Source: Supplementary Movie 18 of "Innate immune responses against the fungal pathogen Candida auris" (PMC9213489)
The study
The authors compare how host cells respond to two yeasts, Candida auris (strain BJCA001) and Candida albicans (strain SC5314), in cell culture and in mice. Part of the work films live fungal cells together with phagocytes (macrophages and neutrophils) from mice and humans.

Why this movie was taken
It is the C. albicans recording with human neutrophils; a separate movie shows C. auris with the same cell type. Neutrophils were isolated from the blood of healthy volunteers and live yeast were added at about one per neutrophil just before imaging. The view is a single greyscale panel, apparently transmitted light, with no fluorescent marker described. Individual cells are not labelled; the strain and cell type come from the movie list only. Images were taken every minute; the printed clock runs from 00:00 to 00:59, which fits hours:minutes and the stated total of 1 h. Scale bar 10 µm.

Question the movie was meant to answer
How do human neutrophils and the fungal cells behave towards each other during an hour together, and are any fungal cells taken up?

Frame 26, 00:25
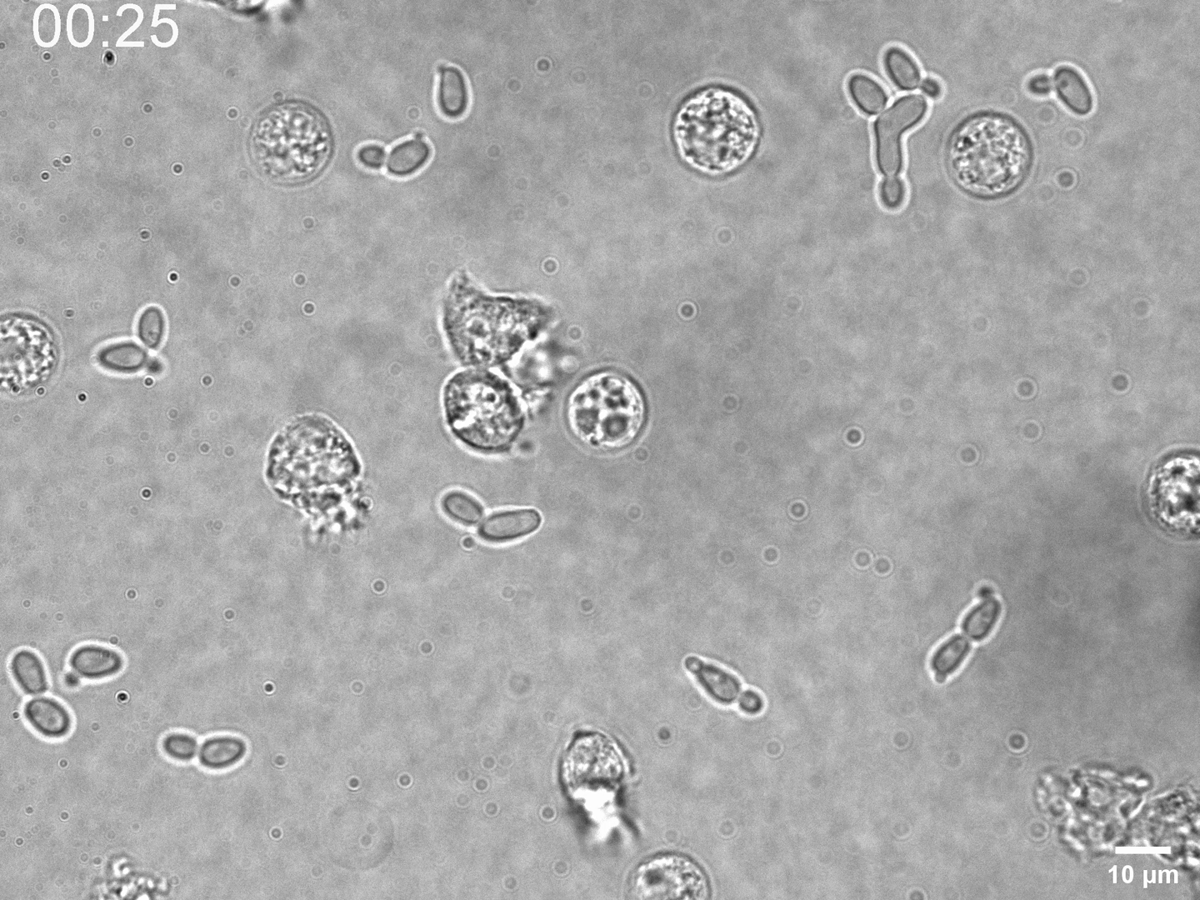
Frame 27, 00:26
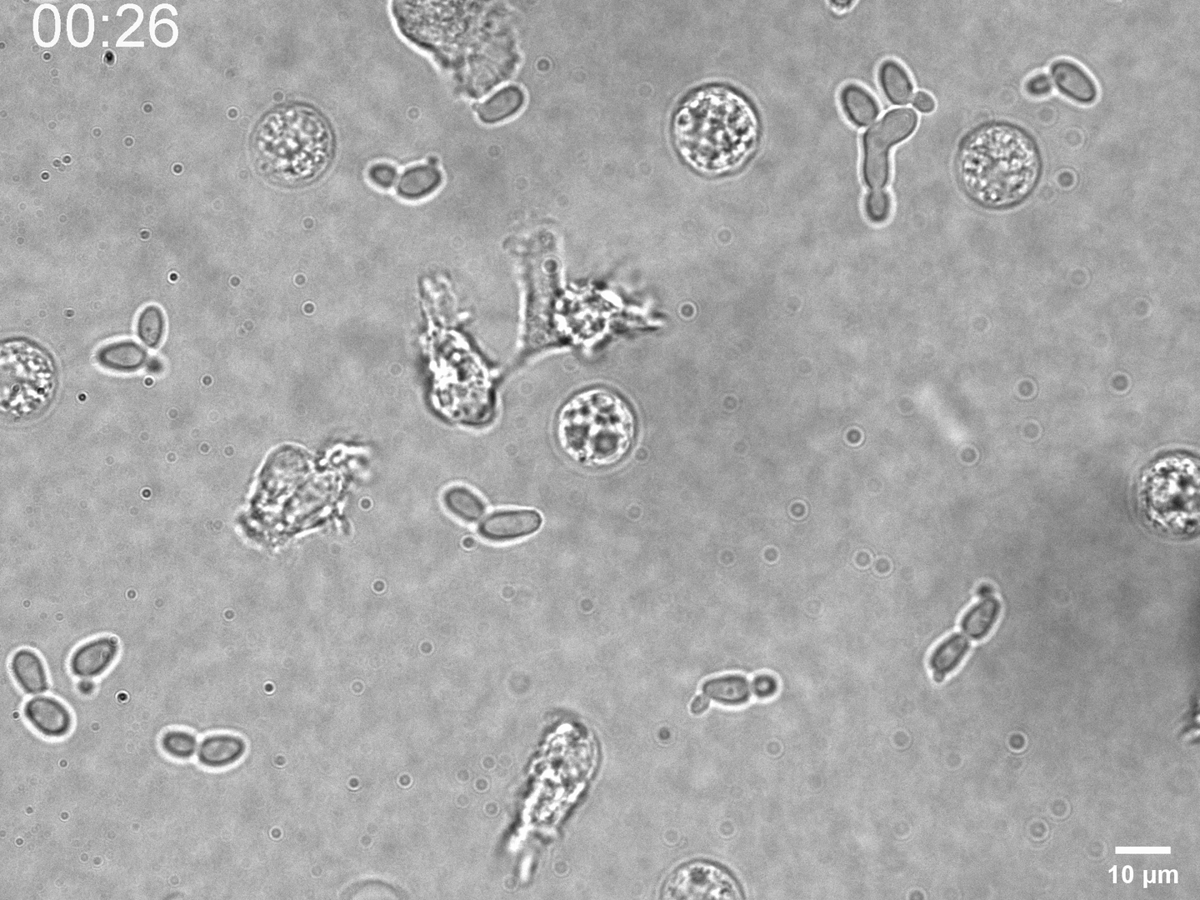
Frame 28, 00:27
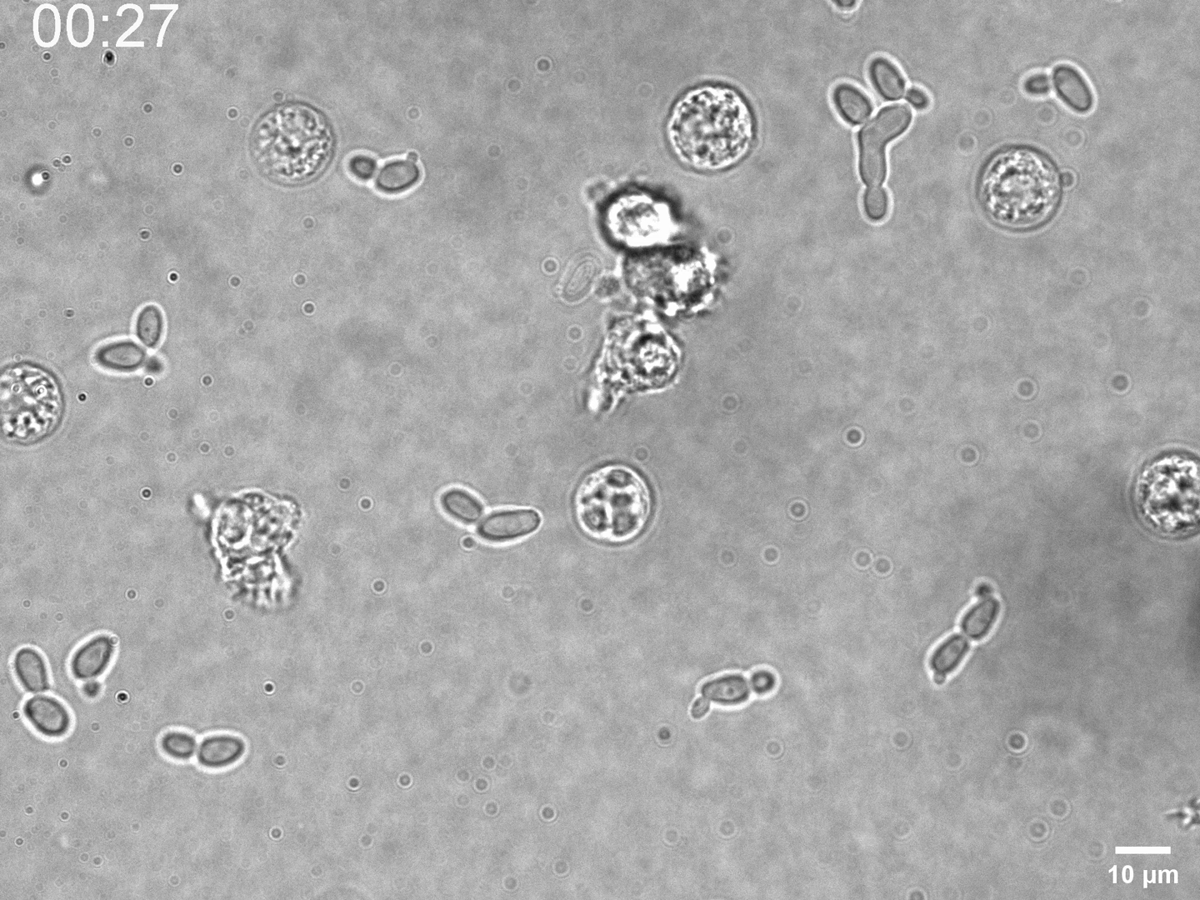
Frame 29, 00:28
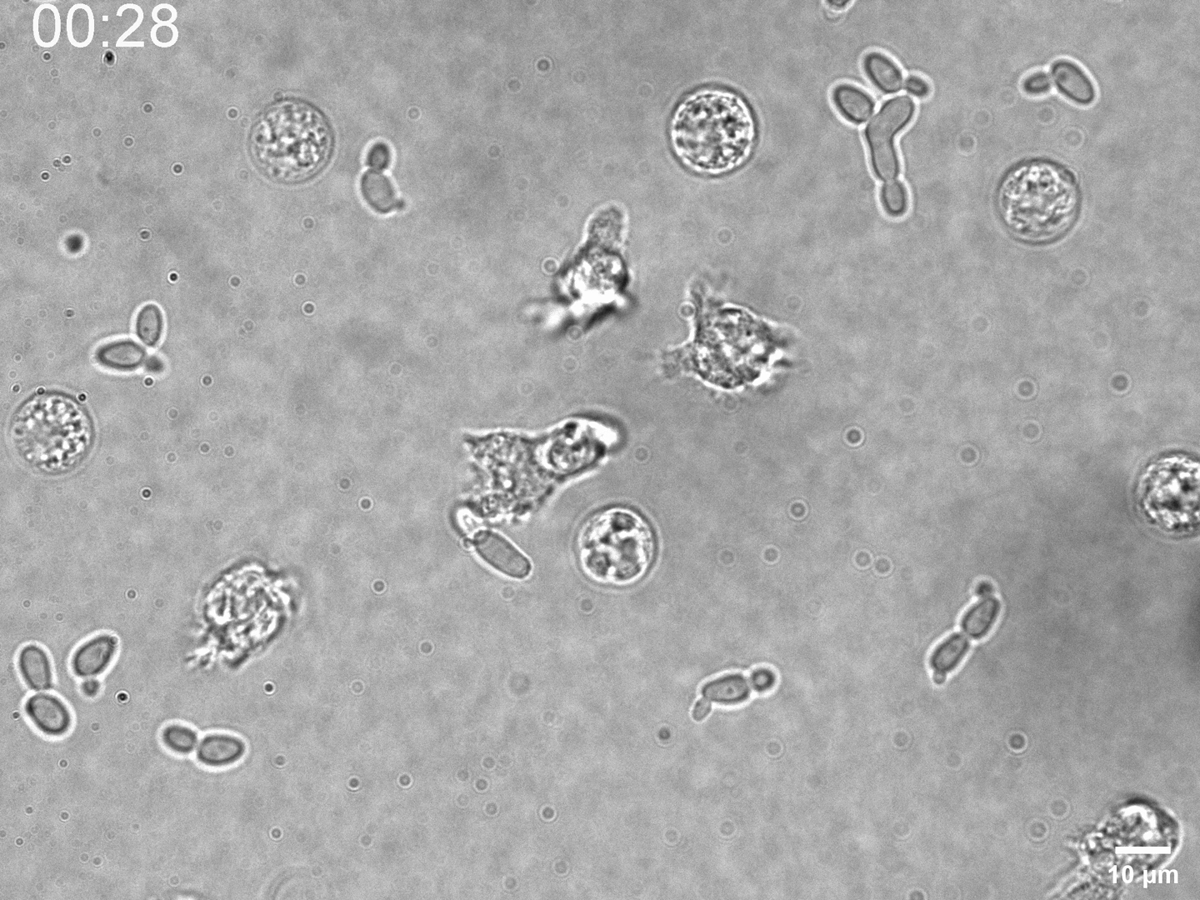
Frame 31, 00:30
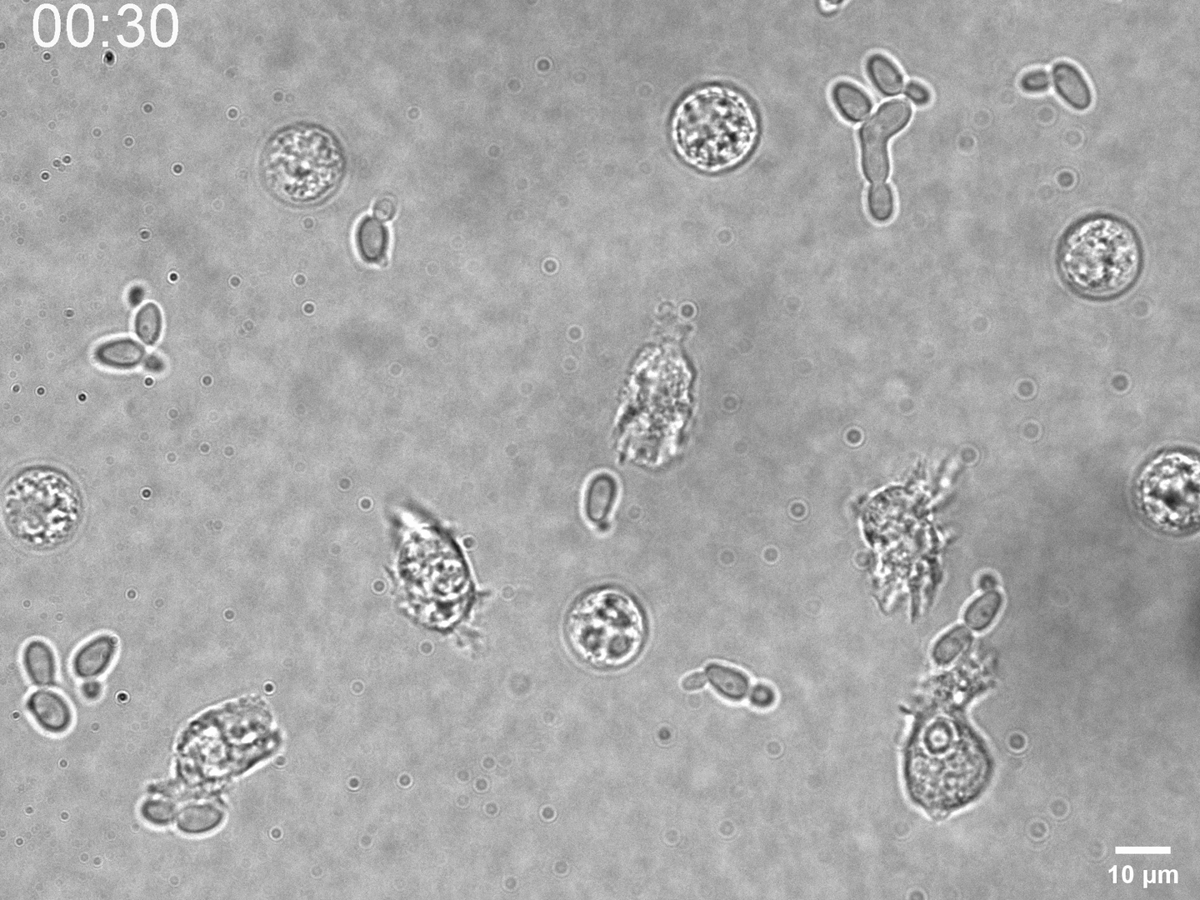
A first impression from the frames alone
A neutrophil may release one yeast from its rear while its front takes up a mother-bud pair. Seen: at 00:26 a spread neutrophil touches the single yeast, and that yeast leaves its place. At 00:27 a pale oval of similar length lies beside the stack, and a ring-like body is visible in the lowest cell. At 00:28 that cell has an oval compartment about 10 µm long in its narrow rear while its broad lamella reaches the elongated pair. At 00:30 a free yeast about 9 µm long lies close to where the rear had been, and the pair is no longer outside. Notes 13 and 14 treat the rear compartment and the reappearing yeast separately. Inference: the rear compartment could be the yeast itself, held loosely or engulfed and then released as the cell re-polarised onto new prey. Handing off prey this way would mean that early capture is reversible and that loss of a yeast from view is a poor measure of uptake. The simpler alternative is that the yeast was pushed or hidden under a thin edge.

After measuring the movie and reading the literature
Yeast was moved outside neutrophils, probably not released
In the one event filmed, a neutrophil took in a mother-and-bud pair of yeast, but the single yeast that seems to come out of its rear was probably never inside it: a matching yeast shape lies outside the cells a minute after contact, and the round body in the cell's rear is still there after the yeast is free.

The question was whether one neutrophil let a yeast out of its rear while its front took up a mother-bud pair. This is one event. The test that would settle it, a marker of inside versus outside at faster sampling, does not exist for this movie, and the yeast is out of sight at 00:28. Within those limits, the parts of the scene are real but the link between them is not supported.

At 00:26 a lamella from a cell at the top edge touches a single, slightly budded yeast. At 00:27 a pale, defocused oval with a bud-like knob lies outside a stack of three neutrophils. In the same image the lowest neutrophil already contains a ring-like body. At 00:28 that cell has a rounded body in its narrow rear and a broad front on the pair. At 00:29, earlier than the first reader stated, a free yeast is in focus about 40 px from the former rear. It measures 9.6 x 5.1 µm, as did the single yeast at 00:25. At 00:32 two bodies in a V lie inside the cell.

Two things seen speak against release. The oval outside and the body inside coexist at 00:27. The body is still visible in the cell after the yeast is free, clearly at 00:29, 00:32 and 00:33; the first reader named this as a refutation. Against my reading, a ring score did not separate the body from cytoplasm, the oval could not be segmented, and a search for look-alike objects was weak: none of 27 inspected candidates was yeast-shaped, but 45 were not inspected.

My best reading, about 80%, is that cells moved the yeast along outside, lifted it out of focus and left it. Attachment, the cell responsible and the nature of the rear body are untested. Brief entry around 00:28 remains possible, about 10%. None of three other neutrophil movies showed a release, though two were sampled sparsely; Movie 17 gave about four uptakes and no release seen in frames 1-32.

The nearest opened paper shows zebrafish neutrophils dropping conidia (PMC6746390). Nothing new is established here. The source paper uses the films for uptake counts. Its Supplementary Fig. 6g shows, by eye, frames 30 and 60 of this movie labelled C. auris BJCA001, whereas the movie list says C. albicans. Germ tubes appear only in the file listed as C. auris with human neutrophils. List and figure disagree, so the species here is uncertain and probably C. auris. That conflict is more useful than the proposed hand-off.

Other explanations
The first sub-case belongs to the best explanation; rivals 1-3 are alternatives to it, with about 3% left for none of these.

Sub-case of the best explanation, about 25 of its 80 points: yeast held on the outside of the lowest cell's rear at frame 29 and dropped. For: a bright defocused patch at about (600,435), and free yeast about 40 px away a minute later. Against: no yeast outline is resolved there; the neutrophil at about (590,290) has an equally defocused end that could hide it.

1. Yeast inside the lowest cell as the rear body, then released. About 4%. For: the free yeast lies near the former rear. Against: the rear body coexists with the oval (frame 28) and, by eye, with the free yeast (frames 30, 33, 34).

2. Yeast briefly inside some cell around frame 29, distinct from the rear body, and free by frame 30. About 10%. For: it is out of sight for one frame. Against: nothing shows entry or exit.

3. The free yeast is half of the pair, split off. About 3%. Against: two bodies are seen in the cell at frame 33, and the free yeast matches the single yeast in size and small bud.

Separate doubt, not additive with the above: the pale oval is another drifting object, about 10%. For: other defocused objects drift through, mostly large rings. Against: yeast size, bud-like knob, right time; 0 of 27 other faint candidates inspected looked like a yeast (45 not inspected). If so, only the persistence of the rear body argues against release.

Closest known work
PMC6746390 (passages opened), the nearest: in zebrafish live imaging, neutrophils hand engulfed conidia to macrophages, and some drop conidia and leave, followed by uptake by another neutrophil or a macrophage. Same: a living neutrophil may leave a fungal cell behind. Differs: labelled spores that had been phagocytosed, in vivo; here the yeast is not shown to be inside, human cells in vitro, Candida.

PMC3430864 (passages opened): non-lytic expulsion of C. albicans by a mouse macrophage line, below 1%, over about 40 min. Differs: macrophage, slow, prey engulfed first.

Search openings only, not opened: PMC6106086 and PMC8265655 (C. auris evades neutrophils), PMC13712894 (neutrophils internalise C. auris less than C. albicans).

Left as new: nothing established. Dropping of fungal cells by neutrophils is known, and rear release is not shown here.

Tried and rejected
- Automatic segmentation of the pale oval failed; its size is an eye reading.
- Ring-contrast score for the rear body did not separate it from cytoplasm; persistence is a visual judgement.
- Median subtraction found no yeast outside cells at frame 29, although it shows the oval at frame 28.
- Run for this check: a search for other yeast-like faint objects. It is a weak test, because it would not pick out the oval itself and 45 of 72 candidates were not inspected.
- Run for this check: consecutive frames 17-32 of Movie 17. Uptake seen, no release seen.
- Drift, focus change and repeated frames were excluded as causes.
- Literature searches for neutrophil release, dragging or reversible engulfment of Candida gave nothing closer.

